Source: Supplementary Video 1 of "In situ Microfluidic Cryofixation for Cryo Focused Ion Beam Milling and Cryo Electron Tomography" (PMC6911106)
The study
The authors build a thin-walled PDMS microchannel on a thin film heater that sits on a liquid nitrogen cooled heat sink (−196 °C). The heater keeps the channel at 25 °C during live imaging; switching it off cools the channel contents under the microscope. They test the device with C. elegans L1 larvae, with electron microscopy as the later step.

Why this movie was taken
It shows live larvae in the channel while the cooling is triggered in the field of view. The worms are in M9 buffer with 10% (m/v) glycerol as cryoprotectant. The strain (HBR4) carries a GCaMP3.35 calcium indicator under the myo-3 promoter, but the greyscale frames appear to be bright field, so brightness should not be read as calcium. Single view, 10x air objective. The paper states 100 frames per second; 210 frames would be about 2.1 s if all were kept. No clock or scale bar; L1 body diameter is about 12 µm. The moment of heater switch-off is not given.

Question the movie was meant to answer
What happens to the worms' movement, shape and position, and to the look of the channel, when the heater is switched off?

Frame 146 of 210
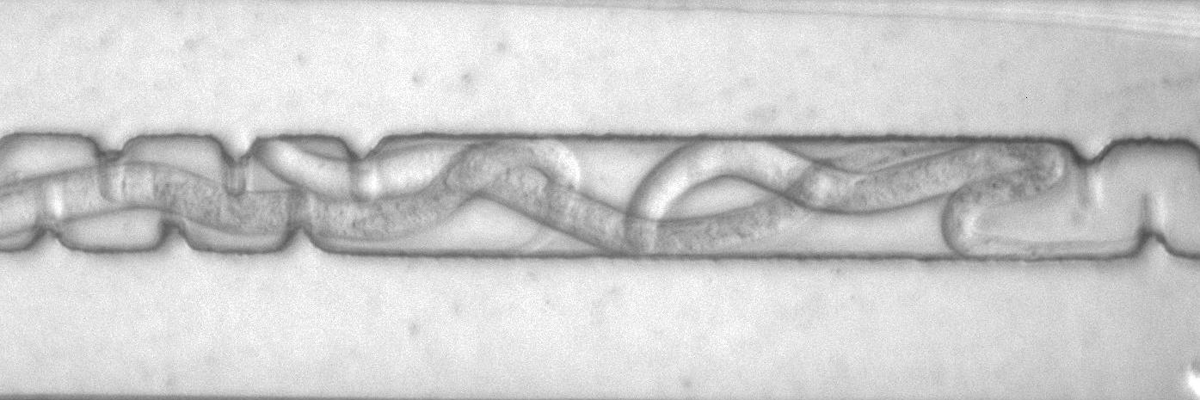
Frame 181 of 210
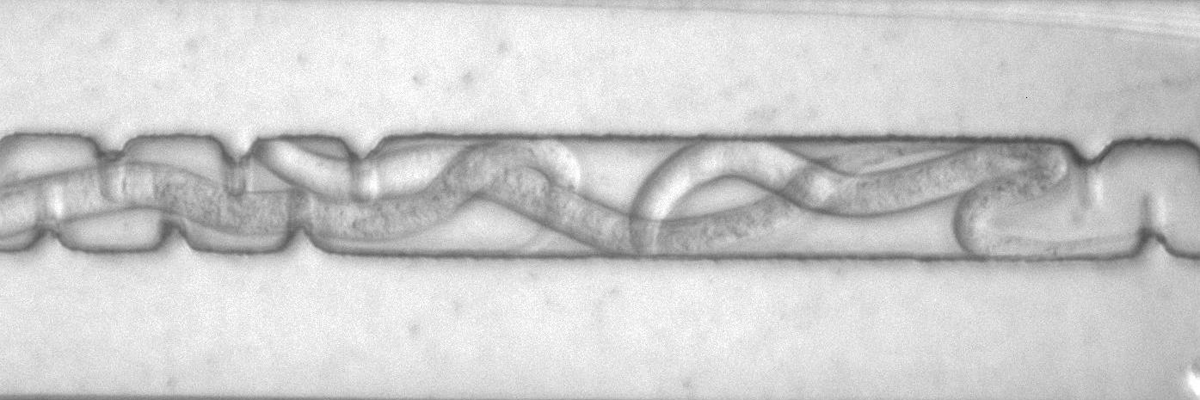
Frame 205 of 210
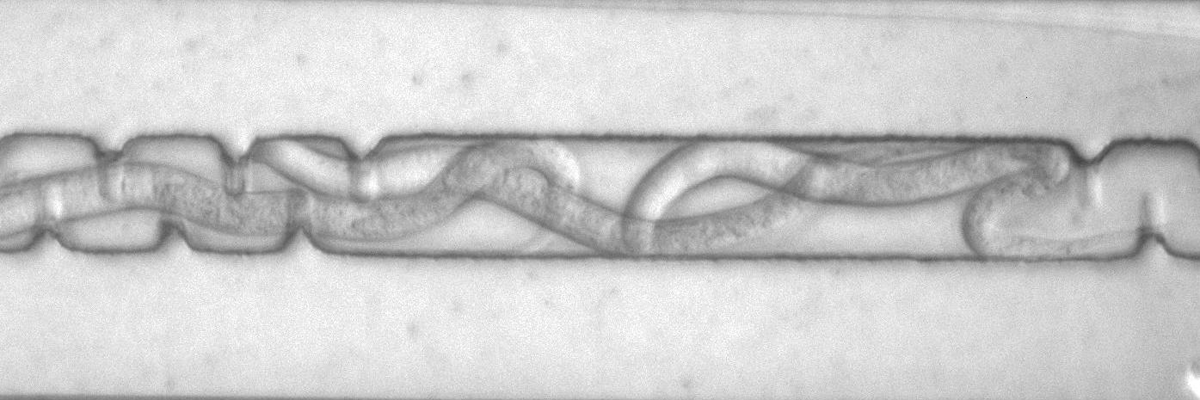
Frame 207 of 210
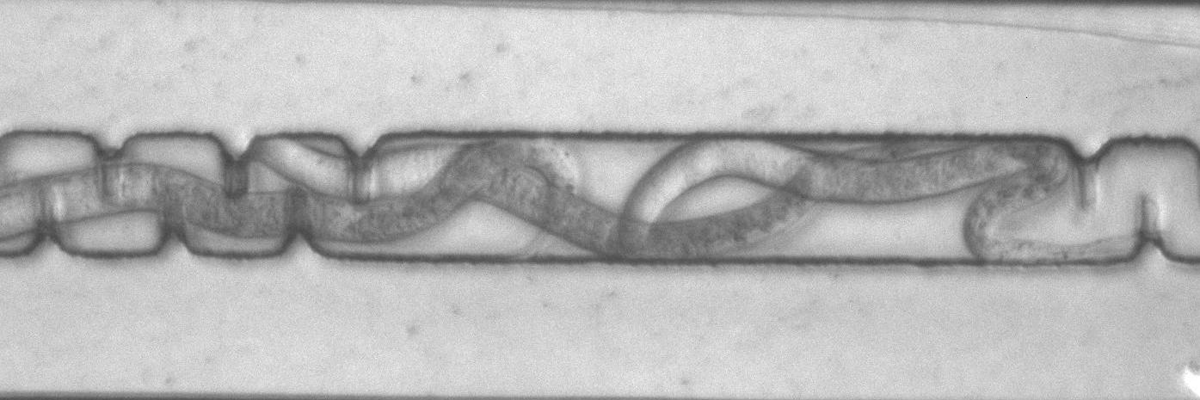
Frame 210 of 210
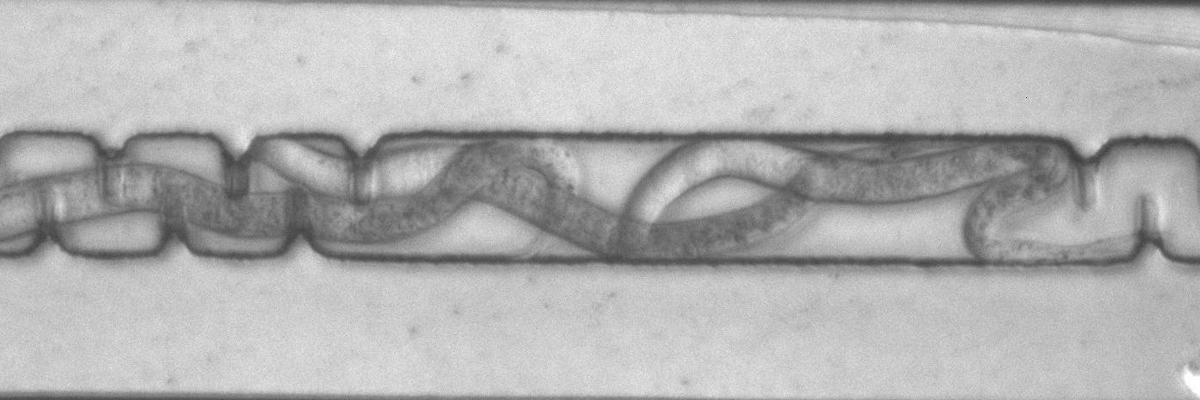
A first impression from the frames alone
Gut-bearing tissue darkens at the transition while pale ends and buffer hardly change. Seen: granular gut segments darken sharply between frames 205 and 207. The pale arch (probably the pharynx-containing front), the pale segment near the constrictions and the thin tail change much less, and open buffer stays clear. Lensing at the body edge alone should affect pale segments of similar width too. Inference: gut cells, which are rich in lipid and lysosome-related granules, may form or reveal scattering ice before other tissues. Alternatively, cooling may change the refractive mismatch of their granules. If ice is the cause, one L1 could hold regions of different cryopreservation quality, which matters for choosing milling sites.

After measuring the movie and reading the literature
Worm guts dim most when larvae flash-freeze
When tiny worms are frozen in about a hundredth of a second under the microscope, their granular gut regions lose more light than their pale regions, roughly in proportion to how dark each already was, and the movie cannot say whether ice crystals are the cause.

What is untested comes first: there is no focus series at 25 C, no diffraction from these animals and no second movie, so the cause of the darkening cannot be decided. This is one freezing event.

What is seen: gut-bearing parts darken more than pale parts at frames 205-207. Gut ends at 0.73 of its earlier brightness, pale body at 0.83, buffer 0.91 and PDMS 0.88. Pale tissue and buffer therefore do change. Dimming is uneven, and raw gut and pale ranges just overlap. Referred to mean buffer, the left animal's pale part gains as much as the weakest gut patches on the right. Corrected for nearby PDMS, the overlap goes: 8 gut patches gain 0.16-0.29 OD, 7 pale patches 0.02-0.10, 56 of 56 comparisons in the same direction. Within animals the gut excess is present in 2 of 2 pairs, about 0.10-0.11 in log ratio, against largest earlier six-frame changes of 0.011 and 0.028. Not every larva in view could be tested.

The same correction argues against gut being special in kind. Darkening is nearly proportional to how dark each patch already was (r=0.93, intercept about zero), and OD after/before overlaps between gut (1.6-2.0) and pale (1.4-1.85). With the mean-buffer reference the fit was weaker (r=0.66), and within gut alone it is weak (r=0.43). Gut texture did not rise more than pale texture.

The walls also separate and thicken, so optics changed too. Blurring earlier frames gives the wrong sign, but is not a full model of defocus.

The most economical reading (inference) is that solidification amplifies scattering already present, and granular gut has most of it. Crystals, freeze-concentration or a greater index mismatch in ice or glass would all do this. Darkening at freezing is known in nematodes, including C. elegans; in Steinernema ice lay in pharynx and intestine alike. A clear-looking pharynx therefore need not be ice-free, nor a dark gut icy.

The source prints this event in Fig. 1c without remark. A second run in Fig. 4 shows no obvious gut-selective darkening. Tomography found no ice in one nematode, not linked to these animals. What remains new is a small measurement on a known phenomenon. Diffraction from gut and pharynx of one darkened larva, with a 25 C focus series, would decide it.

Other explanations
1. Tissue-specific ice (gut crystallises first or more): about 0.1 as the main reason for the contrast. For: sudden darkening is the usual sign of ice in nematodes and partial opacity from ice was a freezing metric in slow cooling here. Against: a similar after/before OD ratio in gut and pale; all tissues change in the same frames, so no order is resolved at 100 fps; Steinernema ice was in pharynx and intestine alike; the source saw none in one milled nematode, not shown to be one of these or to be gut.
2. Focus or wall movement as main cause: 0.1, and a likely contributor. For: walls move and thicken in the same frames. Against: blur gives the wrong sign. Gaussian blur is not a full bright-field model, so not excluded.
3. Uneven illumination, heater reflectance or frost: explains general dimming and the gradient; 0.05 for the gut excess, which survives local correction in 56 of 56 comparisons.
4. Overlap or depth of crossing bodies: 0.05. It may inflate the darkest patch (gutB 670-750) and sharpen the step in C near x 800; A's gut patches and C's patches away from the crossing still exceed pale.

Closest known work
Nearest: PMC4000207 (passages opened). Steinernema larvae darken suddenly and stop moving on freezing, attributed to scattering by ice; it cites the same in C. elegans. Same: sudden darkening at freezing. Differs: slow cold-stage cooling; passages read describe whole animals; EM found ice in pharynx and intestine alike. Left as new: only a measurement, in one event, that gut loses more light than pale regions of the same animal in millisecond freezing, roughly in proportion to prior darkness.
PMC5042431 (passages opened): mouse embryos 'dark flash' at intracellular ice formation; different organism, slow cooling.
PMC11434347 (passages opened): heat model of the same type of device; no tissue optics in passages read.
PMC12373960 (passages opened): on-stage rapid freezing of cells with almost no ice in HeLa; no such tissue contrast in passages read.
Searches covered PMC titles and abstracts only; the authors' 2018 J. Microscopy paper did not come up in the search.

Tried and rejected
Pure blur (wrong sign). Pure global dimming (same-animal pairs and local correction still differ). Order of freezing between tissues: not resolvable; all patches start in 205, and the top rows of 205 are dimmer than its bottom rows, consistent with sensor row timing. Texture SD as evidence of new crystals: inconclusive. In my first version I rejected proportional amplification as a full account on the mean-buffer regression (r=0.66, intercept 0.11); correcting for nearby PDMS reversed that (r=0.93, intercept 0.001). The local correction was added afterwards, so both are reported.

